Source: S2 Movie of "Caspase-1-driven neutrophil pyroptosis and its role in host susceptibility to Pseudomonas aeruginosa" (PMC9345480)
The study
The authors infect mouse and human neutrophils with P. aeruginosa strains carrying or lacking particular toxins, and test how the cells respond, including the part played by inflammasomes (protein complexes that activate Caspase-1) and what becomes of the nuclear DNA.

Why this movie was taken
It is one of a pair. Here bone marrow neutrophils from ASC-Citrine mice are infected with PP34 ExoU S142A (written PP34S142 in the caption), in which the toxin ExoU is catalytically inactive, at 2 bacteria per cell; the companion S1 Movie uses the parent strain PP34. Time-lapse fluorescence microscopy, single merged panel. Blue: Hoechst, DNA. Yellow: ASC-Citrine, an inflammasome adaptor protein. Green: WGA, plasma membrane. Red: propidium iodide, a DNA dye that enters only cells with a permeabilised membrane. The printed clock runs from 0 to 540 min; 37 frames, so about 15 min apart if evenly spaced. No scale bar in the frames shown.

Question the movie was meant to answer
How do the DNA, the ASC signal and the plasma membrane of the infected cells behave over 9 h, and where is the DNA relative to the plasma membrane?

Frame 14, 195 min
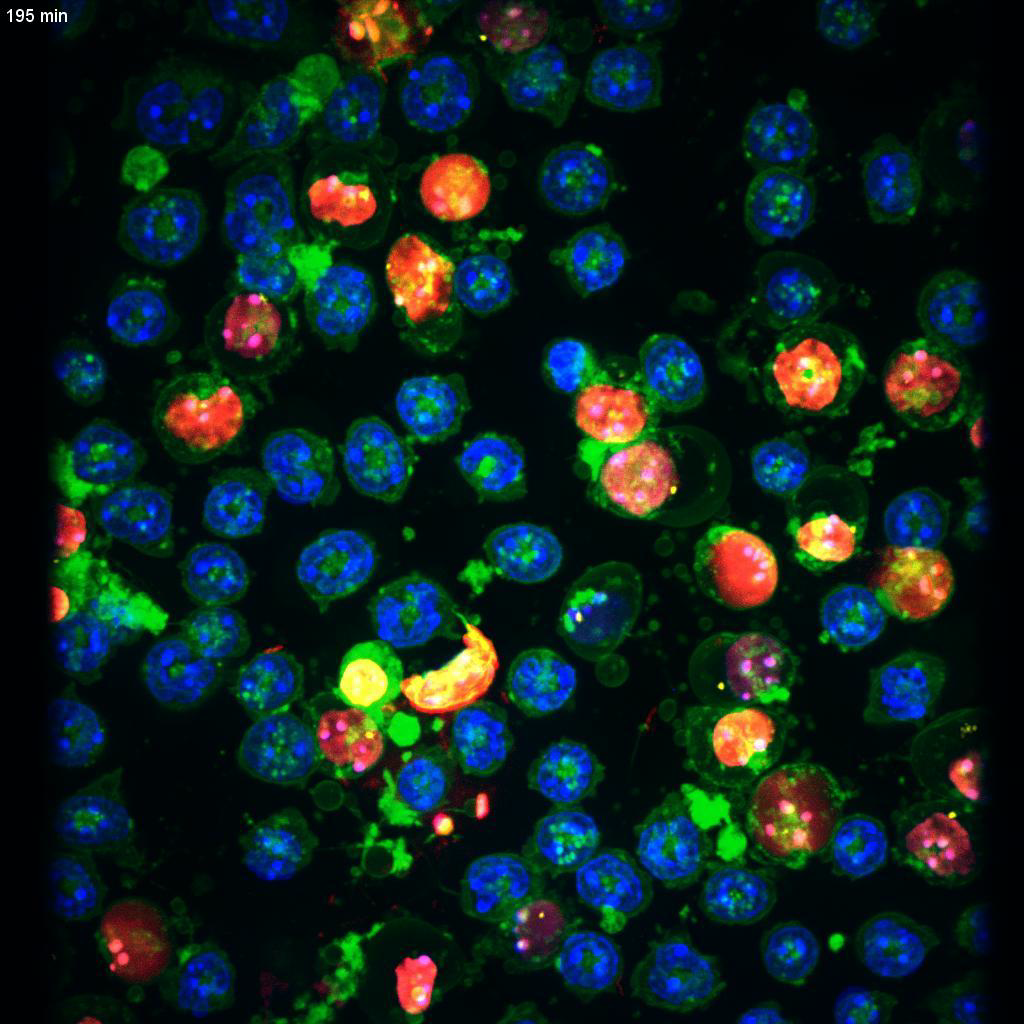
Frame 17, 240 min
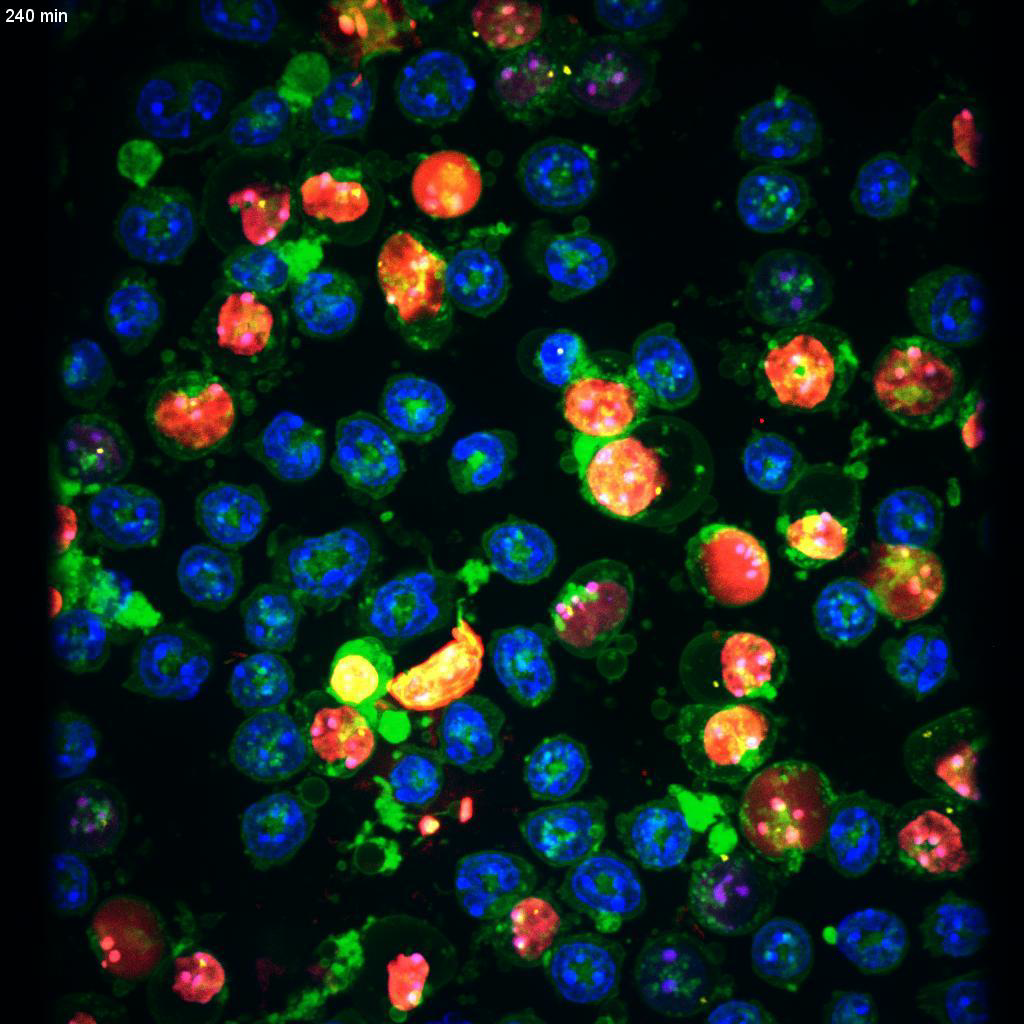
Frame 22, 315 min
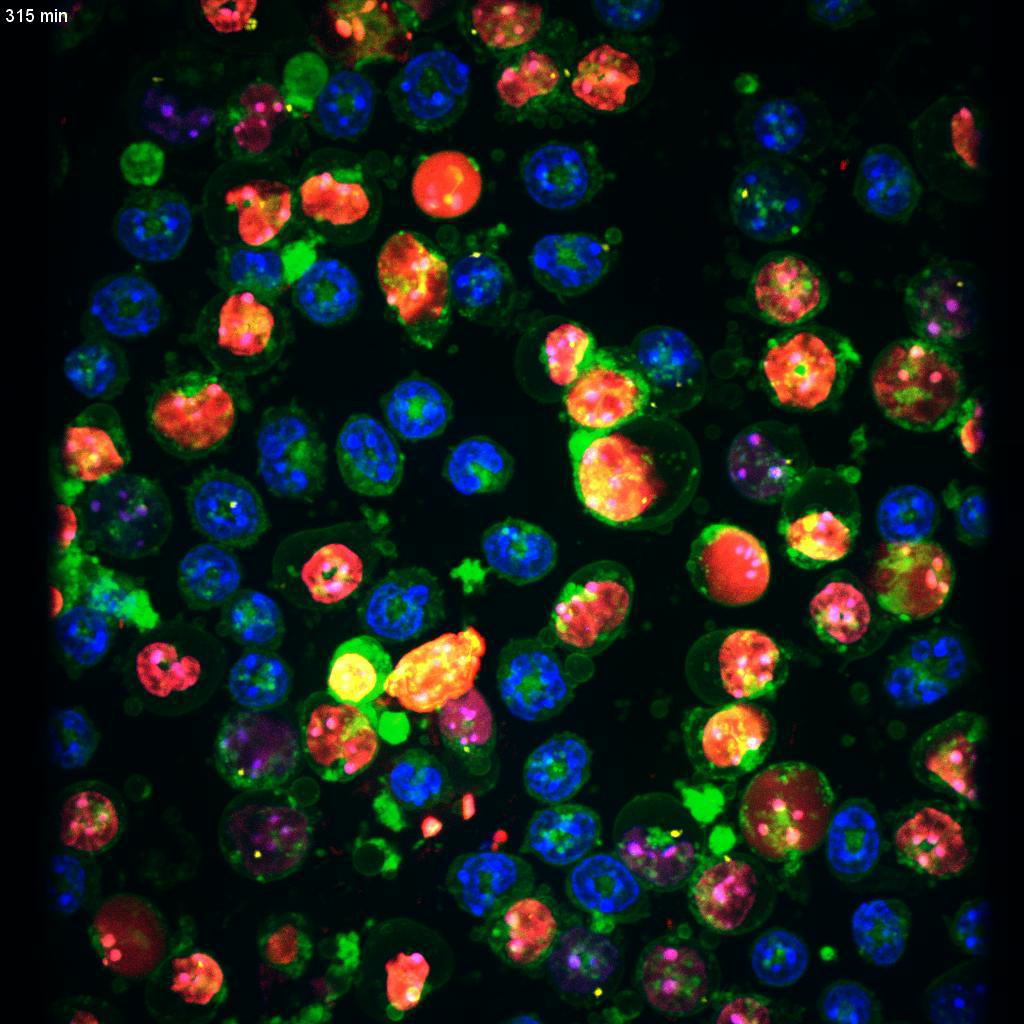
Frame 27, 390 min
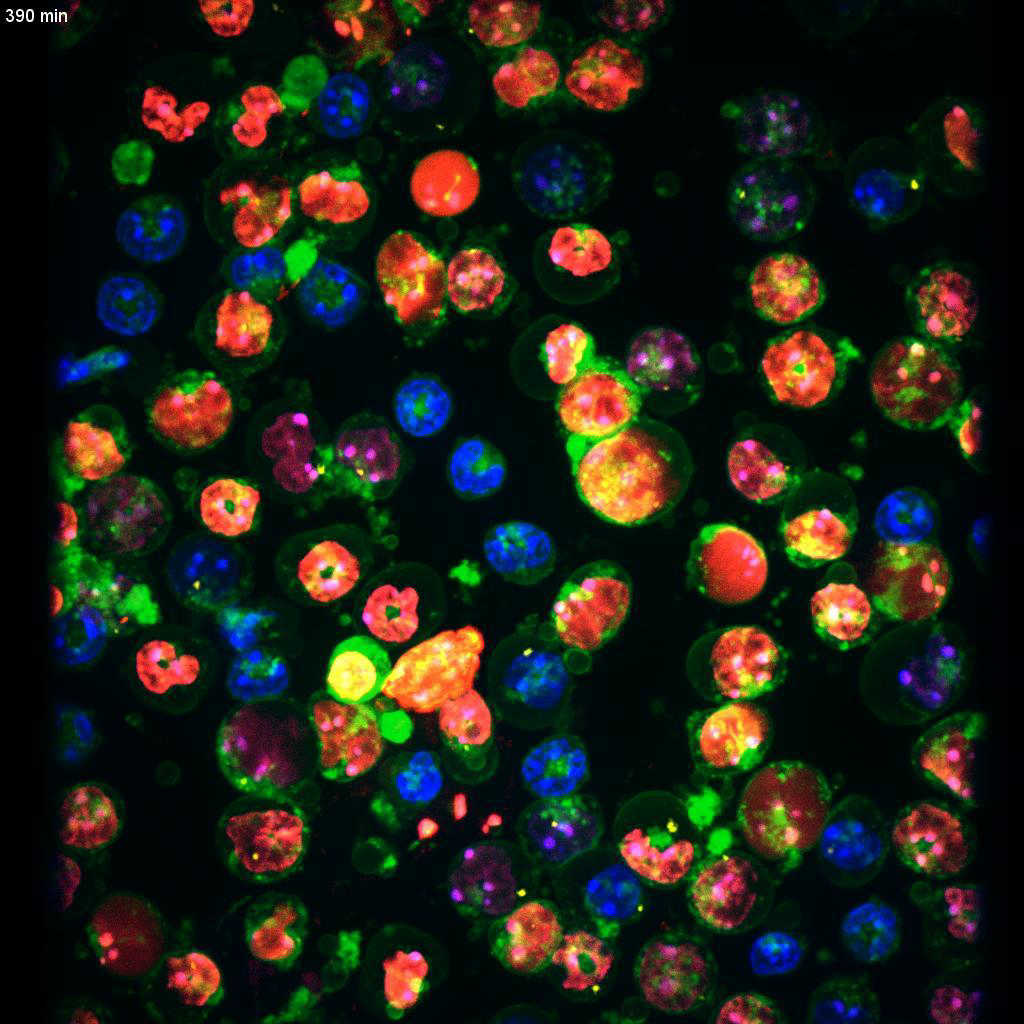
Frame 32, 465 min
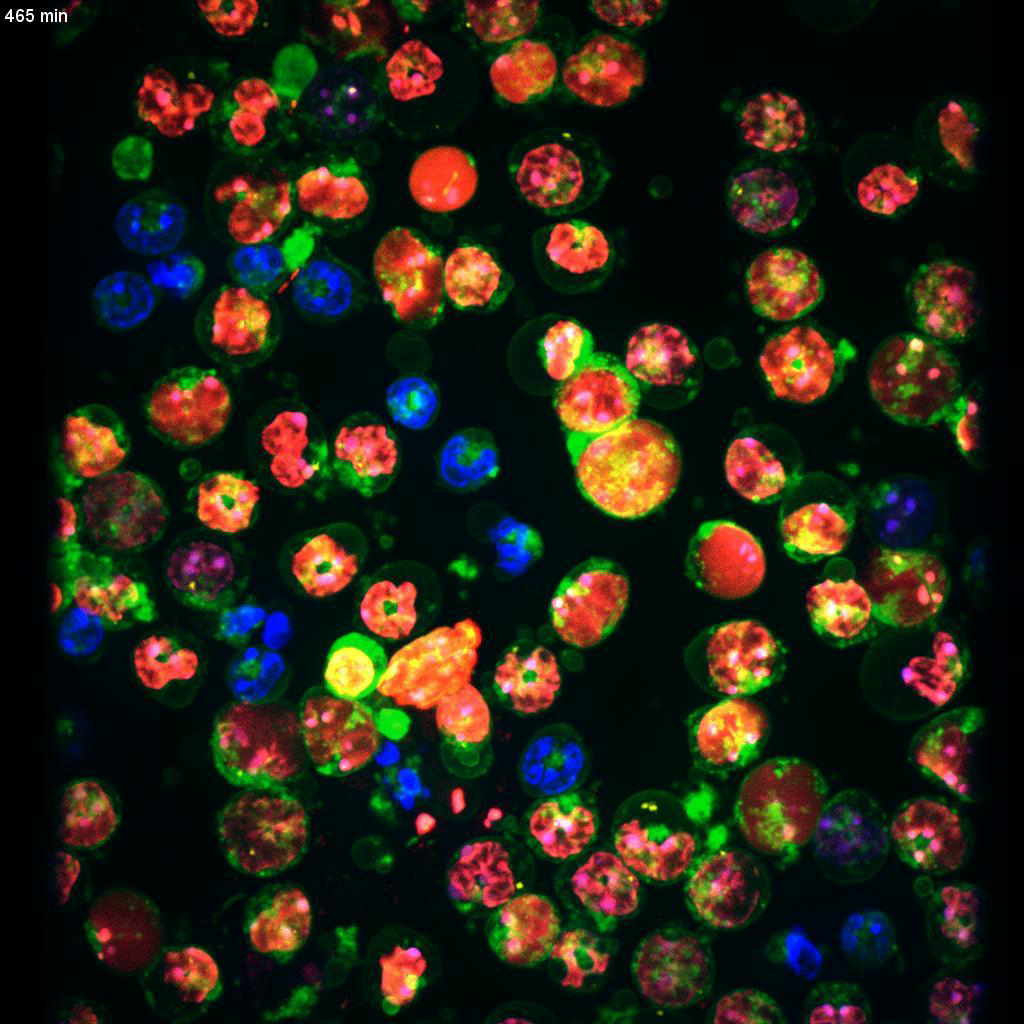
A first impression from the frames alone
Hoechst dims and chromatin blurs after the ASC speck and before strong propidium entry; texture often returns later. The frames repeatedly show a speck, then a fainter, smoother Hoechst nucleus with a few remaining foci, while propidium is absent or barely detectable. Many of these nuclei later become sharply textured rings as propidium brightens. Dye displacement alone explains the earliest fading poorly, because little propidium is visible then. Inference: an early ionic or osmotic change through small pores may swell the nucleus and reversibly loosen chromatin, with recondensation when the membrane fully opens. Hoechst loss or a focus change as the cell lifts are alternatives.

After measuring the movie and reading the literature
DNA stain dims before the red dye shows
In 30 of 49 tracked dying mouse neutrophils the blue DNA stain had already dimmed by more than a quarter one frame (about 15 min) before the red leak dye became visible, which fits the DNA loosening the authors already describe, although the cause was not tested and texture clearly returned in only some cells.

The decisive tests cannot be run here: there is no histone reporter, raw z-stack, smaller leak dye or gasdermin-deficient movie. What follows is the order of events seen in a rendered movie.

When an infected neutrophil assembles its inflammasome, a bright ASC speck appears. In the cells the first reader named, the patchy nucleus then becomes a dimmer, smoother disc with a few bright foci, and red comes afterwards.

I tracked nuclei and aligned 49 clean deaths, of 71 tracked, to the first visible propidium. In 30 of 49 Hoechst was already below 0.75 of baseline one frame earlier, with red at a median of 2/255; there, 80% of the final loss had happened at 1.2% of the propidium plateau. The other 19 lacked this early drop. Living cells did not dim. The drop came one frame after the first detected speck in 23 of 38 timed deaths, but before it in 6.

In the companion movie with active ExoU, only 1 of 27 deaths shows the early drop; red jumps in one frame and Hoechst stays at 0.86. Propidium displacement is therefore a poor main explanation, although the two movies are scaled differently and low red is clipped here.

Other parts of the claim are weaker. Interior contrast fell clearly in only 11 of 24 early-fading cells, and ExoU deaths lose texture too. Outlines do not grow. Later, edge sharpness rises in 20 of 24, but by more than a fifth in only 9, and interior contrast rises in 7. Full reversal is not shown; brightening propidium could reveal faint structure.

The best explanation, by inference, is the decondensation the paper reports, which needs gasdermin D and calcium but not lysis. A delay before propidium is expected, since propidium enters pyroptotic macrophages later than smaller Sytox Blue. Hoechst loss and cell rounding may contribute.

Fig 3C prints what appear to be two of these cells, dim and speck-bearing with little red, but plots only end-point percentages. In the passages I read the order is not stated. Fig 4 and S1-S3 Figs were not opened. Chromatin swelling before rupture is established for NETosis, and macrophage nuclei condense near Sytox entry.

What is left as new is a timing detail: in one movie and a majority of its cells, the DNA stain dims before the leak dye is visible, and this is rare in the one ExoU-active movie.

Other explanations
1. Hoechst loss, or a change in its binding with ionic change or altered dye transport (about 20%; may contribute). For: projected Hoechst falls to about half and does not recover; foci dim later. Against: foci hold most brightness at first, and the pattern changes in some cells. Needs a histone reporter; cannot be run.
2. Focus shift or rounding (about 12%; probably contributes). For: ballooning at the same time, seen by eye in some cells and not counted; area unchanged. Against: foci and specks stay sharp and neighbours are unaffected. Needs raw z-stacks; cannot be run.
3. PI displacement or quenching below the display threshold (about 8% as main cause). For: clipped red; the drop is in the PI frame or later in 19 of 44. Against: S1, uncalibrated.
4. Bleaching, drift or compression: bleaching and global drift excluded by live cells; compression by the dimmed control.
5. Reversible recondensation on full membrane opening: edge sharpness up in 20 of 24 but >1.2-fold in only 9; interior contrast up in 7 of 24. Not supported as a rule; brightening PI alone could reveal faint structure.

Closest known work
Nearest: PMC9345480 (source; passages, Fig 3 and S4 Fig opened). Same cells and same decondensation; what is left is the single-cell timing against visible PI and its contrast with S1.
- PMC5682879 (opened by passage): pyroptotic macrophages; PI entry delayed relative to Sytox Blue, which predicts a window before PI. No chromatin change in the passages read.
- PMC6294780 (opened by passage): macrophage nuclei round and condense at about Sytox Green entry. Similar to the late edge sharpening; no early decondensation in the passages read.
- PMC6138659 (opened by passage): live NETosis; chromatin swells and cells round before membrane rupture. Same order, different trigger, ends in NET release.
- PMC11984736 (opened by passage): P. aeruginosa-infected mouse neutrophils, Hoechst and Sytox Green at fixed times; no per-cell order in the passages read.
- PMC7132277: not available, not tested. PMC6817590: abstract opening only.

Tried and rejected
- First texture metric: confounded by chromocentres and low signal. Its blue channel returned to baseline; the better metric did not support a return of interior contrast.
- Growth in nuclear area: looked for, not found.
- Bleaching: rejected with live cells.
- Failed runs: the S1 half of a check and the first texture script; redone in checks.
- 22 of 71 main-movie and 12 of 39 S1 PI-onset tracks were dropped (short, dim or overlapping).
- The 540-min lower-right cell was not followed; nothing comes after it.

